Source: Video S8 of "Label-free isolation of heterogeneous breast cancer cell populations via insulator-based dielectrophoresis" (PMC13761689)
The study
The authors built a PDMS microfluidic chip in which sheath flow narrows a stream of suspended cells before it passes a constriction lined with triangular insulating structures. An AC voltage can be applied across the constriction. Downstream, the channel divides into a central waste outlet and two side outlets (CTC outlets). They test how different cell types travel with the field on or off.

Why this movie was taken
It is the field-off recording (label "EF is OFF") of the spike-in experiment at the outlet region. Human breast cancer cells and healthy-donor blood mononuclear cells (PBMCs) were mixed 1:1 in low-conductivity sucrose/dextrose buffer. Green: MDA-MB-231 cells expressing LifeAct-GFP; red: MCF-7 cells expressing mCherry; blue: PBMCs, Calcein Blue stain. Single merged view, 10x objective; the three channels were taken one after another, about 2.6 s between frames of the same channel, 50 frames. Flow should run left to right, as in the paper's figures. The waste outlet is labelled; which side outlet lies nearby is not stated. Scale bar 100 µm.

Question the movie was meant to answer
With no electric field, where does each of the three cell types travel in the outlet region?

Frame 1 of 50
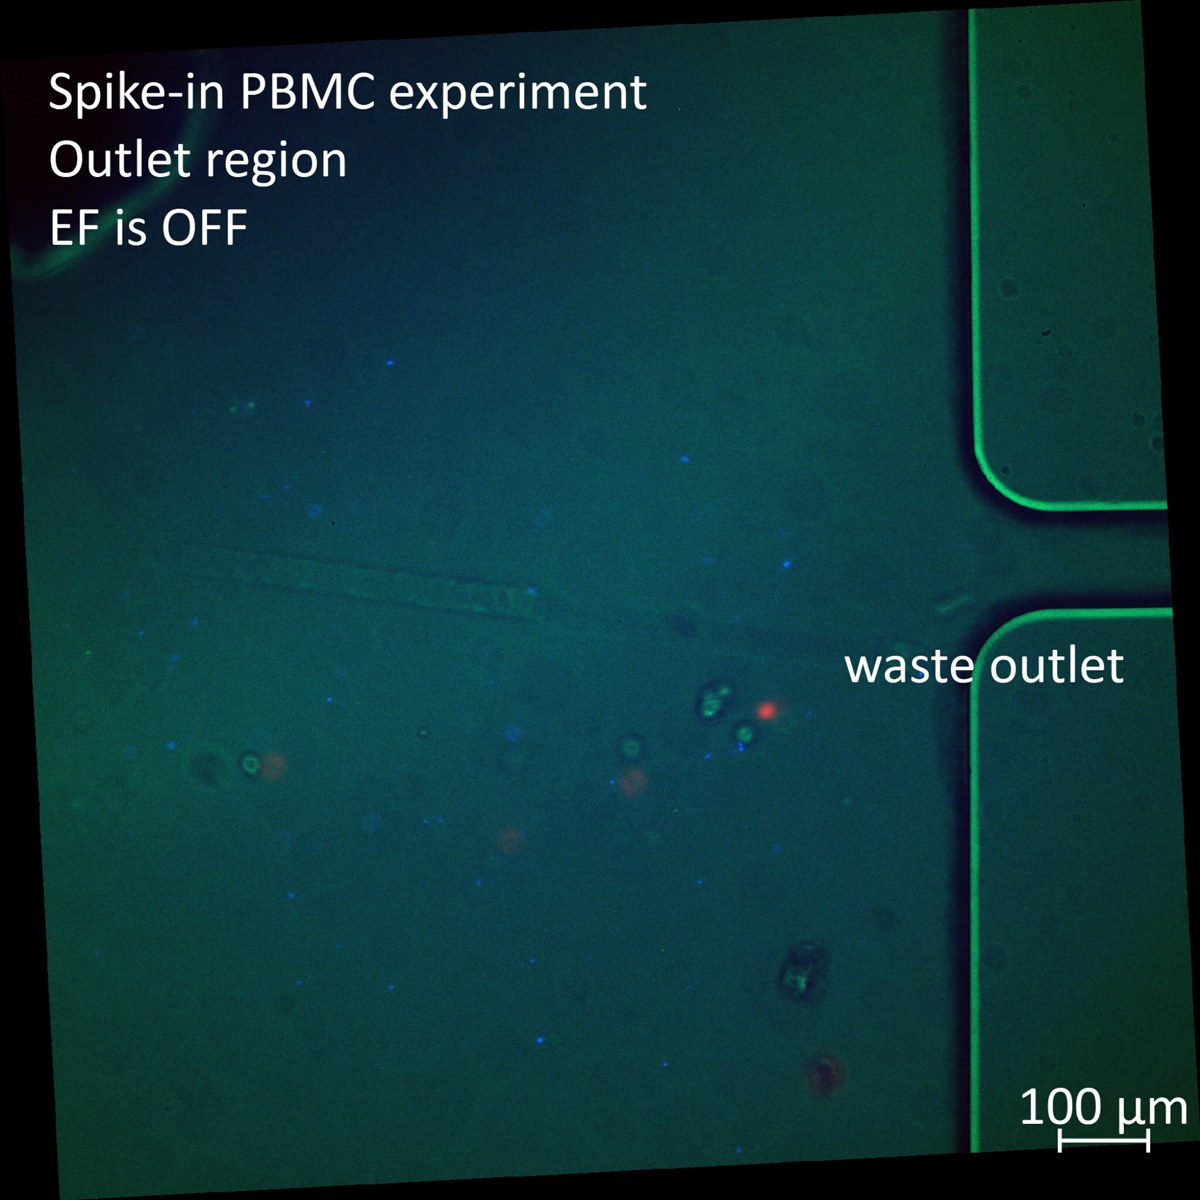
Three kinds of living cell are suspended in a sugar buffer, which maintains osmolarity while keeping conductivity low. With the field on, each cell would polarize according to its membrane and cytoplasm, and dielectrophoretic force would grow roughly with cell volume, so large carcinoma cells should be deflected more readily than small blood cells. With it off, that force is absent: cells should ride laminar streamlines, altered only by sedimentation, sticking or clumping. This recording therefore asks where flow alone delivers each type, presumably the central waste outlet if the sheath keeps the stream focused.

Most cells are still upstream of the waste opening, but one is probably being drawn in: a faint, tilted GFP-channel streak about 40 µm long lies at the mouth, its line uncertain. PBMCs are probably the many small Calcein-Blue points scattered across the chamber, although some look small enough to be fragments. Several mCherry-positive MCF-7 cells, rounded as detached epithelial cells are, lie mostly to one side of the outlet axis. Nearby rounded cells and two clumps show in the GFP channel, but the channel walls do too, so refracted light may contribute and not every outline is certainly an MDA-MB-231 cell. Because channels were captured sequentially, a ring beside an mCherry spot could even be one moving cell. The streak gives a line of travel but not its direction or speed.

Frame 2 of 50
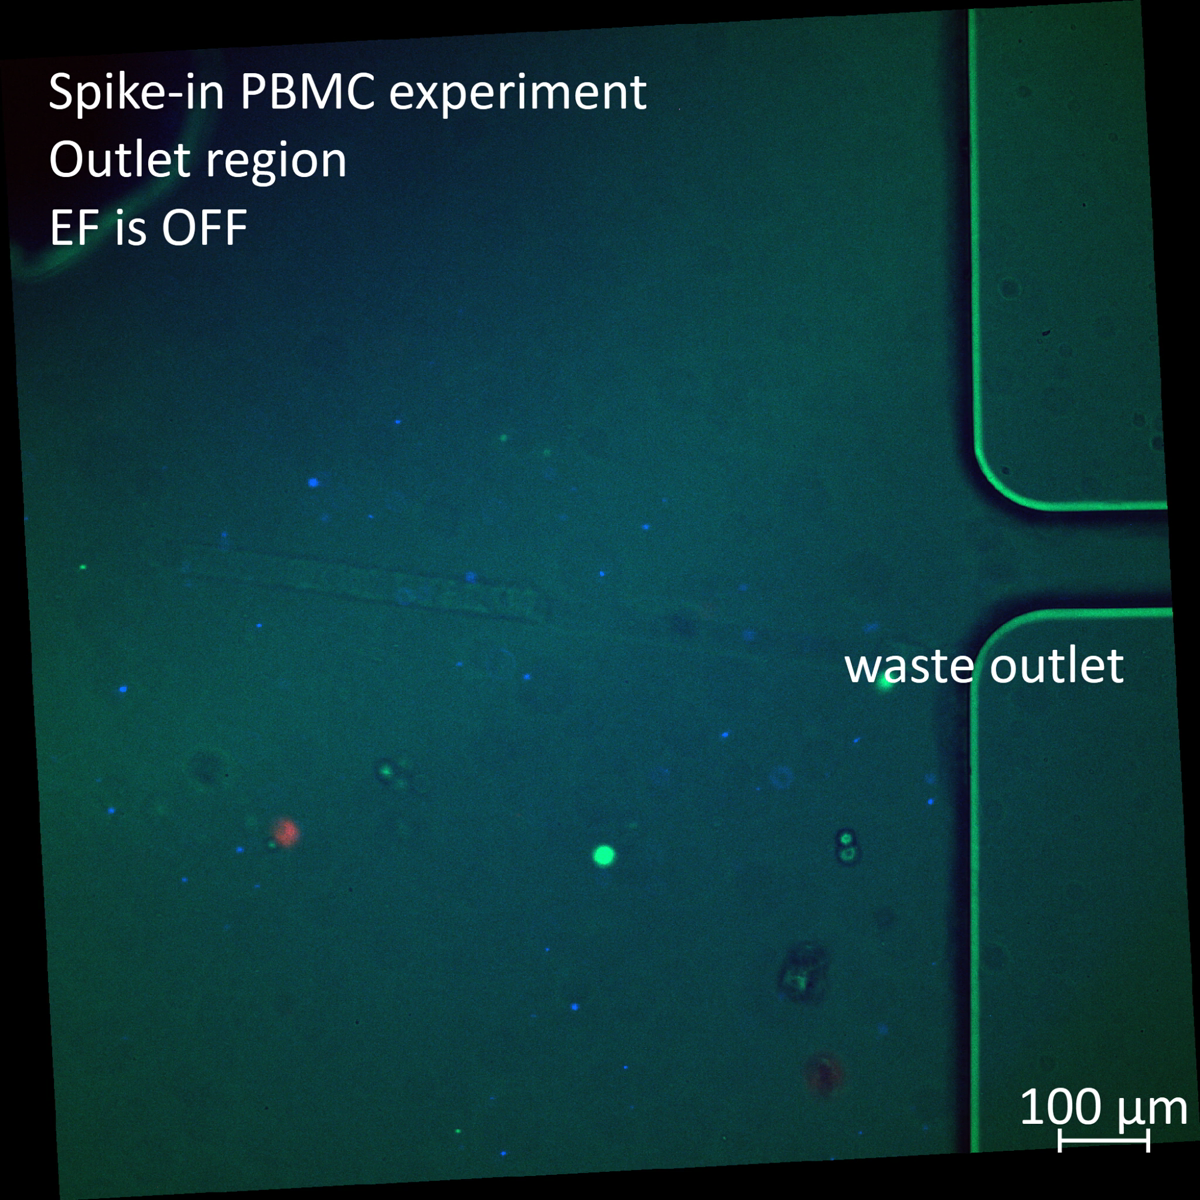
The flow is carrying free cells along fast enough that almost none can be matched after 2.6 s. The MCF-7 cells and rounded cells near the outlet have left their positions, and other cells occupy the chamber. Without dielectrophoretic force, drag from the moving buffer probably sets their paths, but direction still cannot be read from this pair of frames.

Two intensely LifeAct-GFP-positive MDA-MB-231 cells now appear, one well upstream and one just outside the waste opening; neither is clearly inside it. The upstream cell is round, as expected once a cell detaches and its actin cortex pulls it into a sphere. Its brightness makes the earlier weak rings less likely to be MDA-MB-231 cells: they, like the paired rings now near the outlet wall, may be other cells outlined by refracted light.

One bright MCF-7 cell lies farther upstream, and PBMC-like points remain widely scattered. The large dark clump and the faint mCherry-positive body beside it have not moved, so they are probably stuck to the chamber and say nothing about outlet choice.

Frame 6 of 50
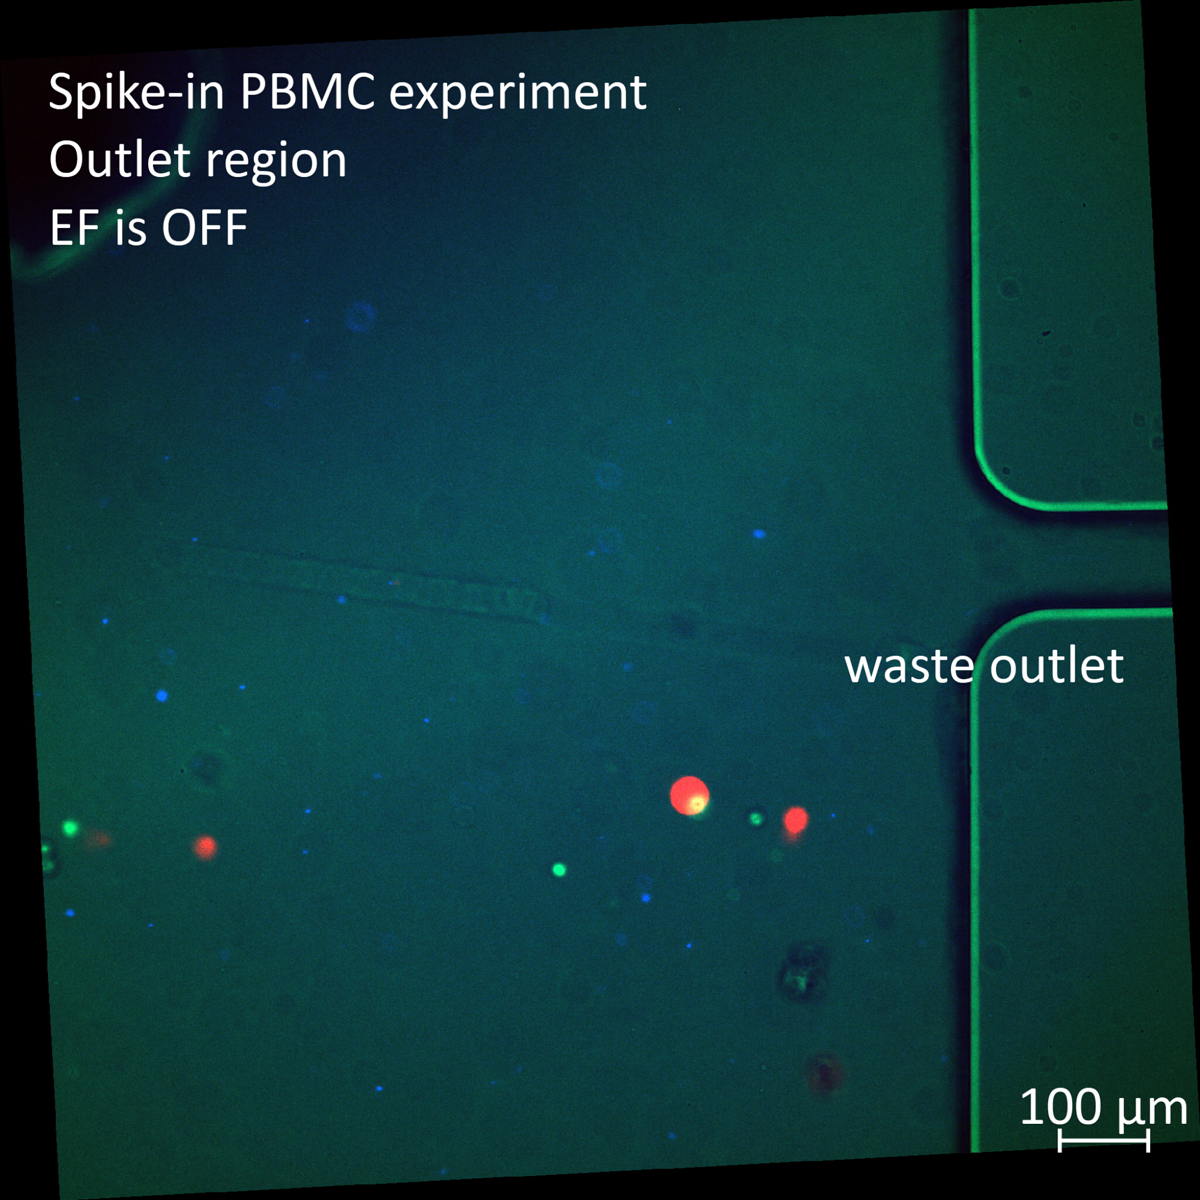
Flow is delivering the carcinoma cells as a stream that bends toward the waste outlet, the expected result when drag alone sets their paths. New MCF-7 and GFP-channel cells keep appearing within a narrow band beside the outlet axis. Midway through the interval, those farthest downstream lie progressively closer to the opening, and then one elongated GFP-channel object, about 60 µm long, appears inside its mouth. That is probably a cell streaked by faster flow as the channel narrows. It is brighter and farther in than the streak at the mouth in the first frame, so entry is now better supported, though individual cells still cannot be tracked.

PBMC-like points remain spread much more widely, on both sides of the axis, so the two populations are not equally focused; why is unclear.

Some mCherry bodies are elongated or unusually large and may be MCF-7 doublets or clumps, since these epithelial cells often cohere through E-cadherin. The GFP spot overlapping the largest one need not mean contact, because the channels were captured at different times. The stuck clump and its neighbour stay put.

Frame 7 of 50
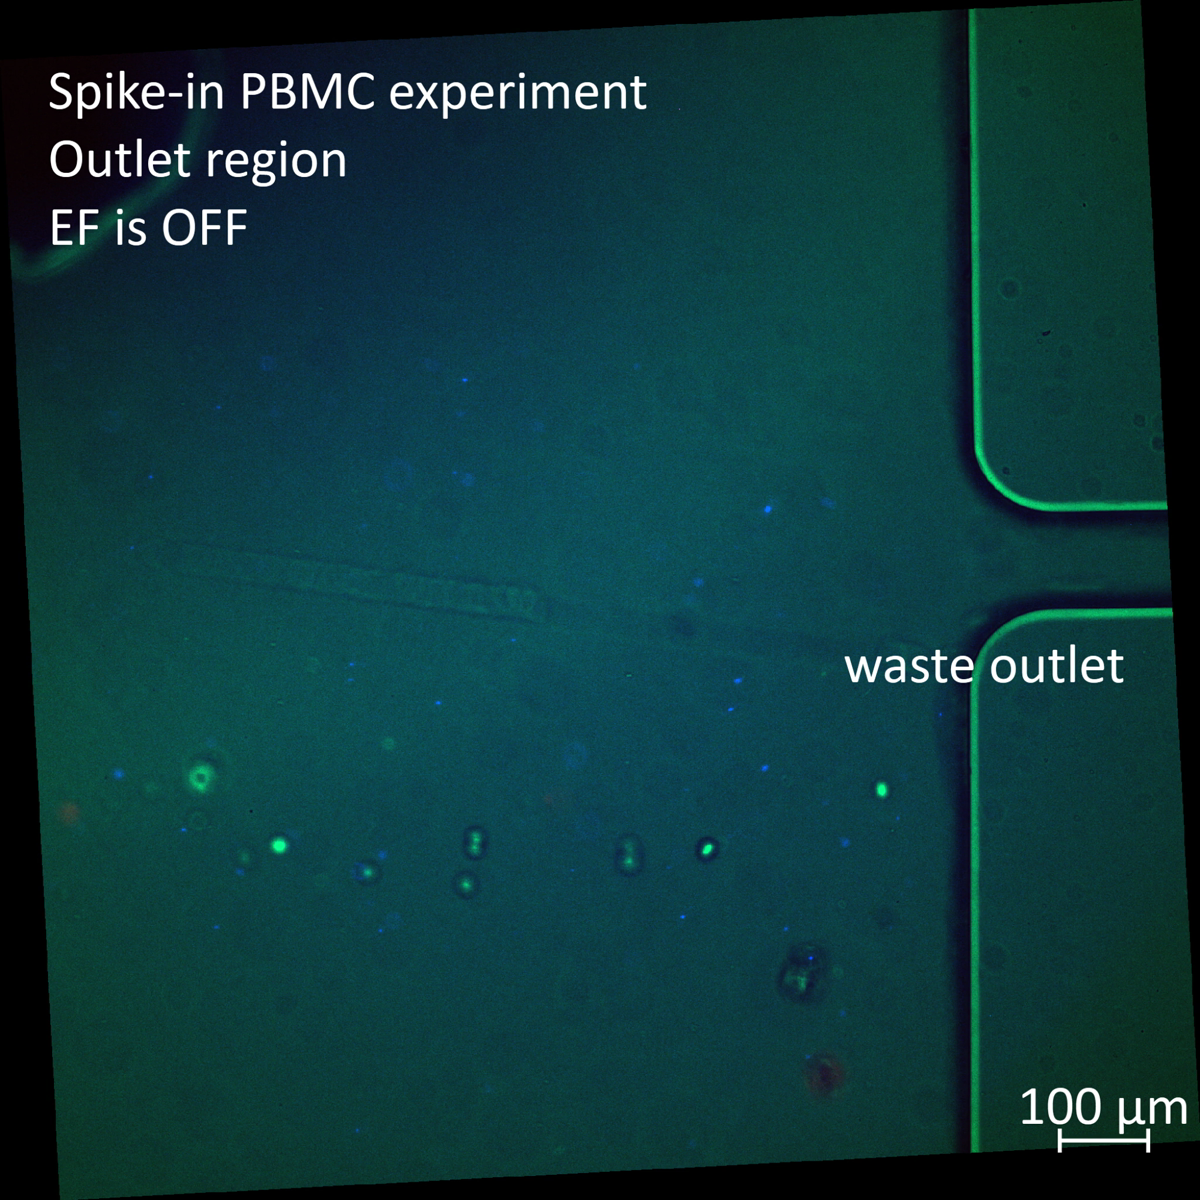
Flow has replaced the carcinoma cells again, and this batch is nearly all GFP-channel cells, with only a faint mCherry trace or two. The bright MCF-7 bodies of the previous frame are gone, so arrivals are patchy and a single frame says little about the ratio of the two lines.

The new cells occupy the same band beside the outlet axis. The one nearest the waste opening lies closer to the axis than those upstream, consistent with streamlines converging on the outlet. That path does lead in: a thin GFP-channel streak about 60 µm long lies inside the waste channel, along the wall on the band's side, with a shorter one at the lip. Both are faint and dark-edged, so their line is uncertain.

Three compact, intense cells are the best MDA-MB-231 candidates. The dimmer, dark-rimmed bodies probably owe much of their contrast to refraction, so their identity stays uncertain. Two are paired: perhaps adhering cells, or cells late in division. E-cadherin need not be involved, since MDA-MB-231 cells largely lack it.

PBMC-like points remain spread on both sides of the axis, and the clump is still stuck.

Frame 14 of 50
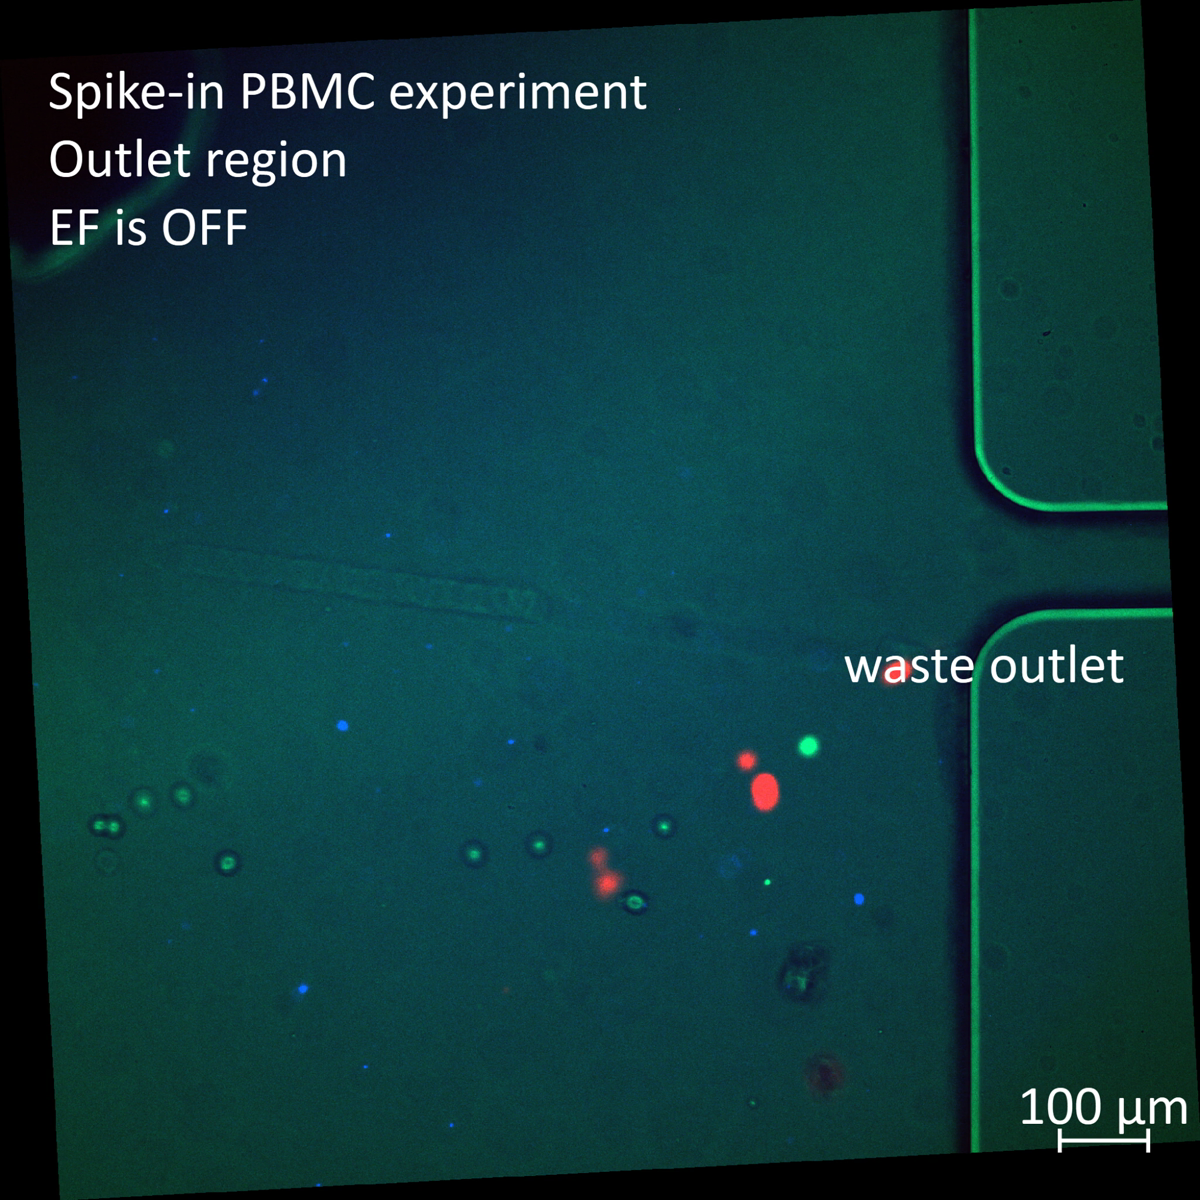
With the field off, flow carries both carcinoma lines along the same converging path, and an MCF-7 cell has probably now entered the waste outlet. Early in the interval, a dim mCherry smear lies well inside the waste channel, along the wall on the band's side. Intense MCF-7 and MDA-MB-231 cells then take turns in the band, and bright cells of each line appear closer to the axis just outside the mouth. In the current frame, MCF-7 bodies, with one MDA-MB-231 cell among them, trace that curve up to the opening. This fits drag acting alike on both lines. A bright MCF-7 cell near the bend was absent one frame earlier; if it entered in between, it covered about 0.9 mm in 2.6 s, at least 0.35 mm/s.

The band is not absolute: one round MCF-7 cell lay on the axis, and in the next frame one lay about 200 µm beyond it, so focusing is imperfect.

The largest MCF-7 body, roughly 30 by 40 µm, is probably a doublet or clump, though saturation may enlarge it. Many dim, dark-rimmed cells could be either line, so the ratio remains unreadable.

PBMC-like points stay scattered, and a faint Calcein-Blue dash at the mouth hints at a PBMC being drawn in. The brightest, about 10 µm across, fit whole mononuclear cells; the faintest may be fragments or out-of-focus cells.

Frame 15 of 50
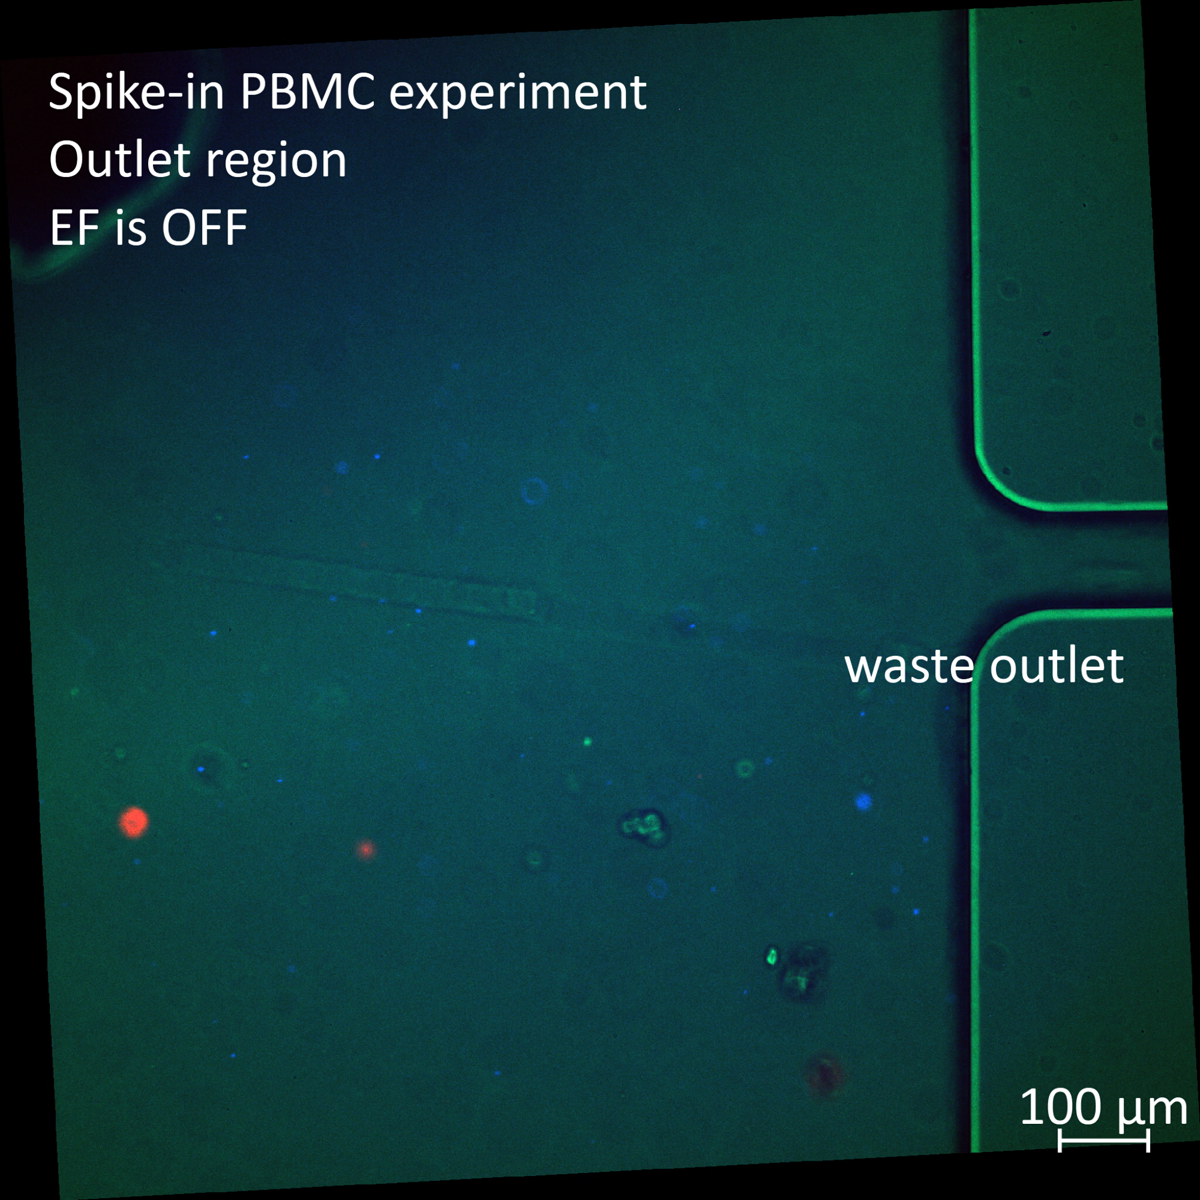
Flow has swept out the earlier batch of bright carcinoma cells, and a sparser one is entering behind it. Two mCherry-positive MCF-7 cells now lie well upstream on the usual side of the outlet axis, where the next arrivals would be expected. If the cells that were farthest upstream all left through the waste mouth, they covered nearly 1 mm in 2.6 s, so flow would be at least about 0.35 mm/s. A faint elongated trace inside the mouth may be one cell streaked by faster flow, but it is too weak to identify.

A new dark-rimmed clump of about three or four cells rides in the carcinoma band. It shows no mCherry, but sequential capture of moving cells leaves its line uncertain. A small bright GFP-channel body now sits beside the stuck clump, perhaps caught, perhaps passing.

PBMC-like points still straddle the axis. Some appear as hollow rings, probably defocused cells, so this population seems spread in depth as well as width.

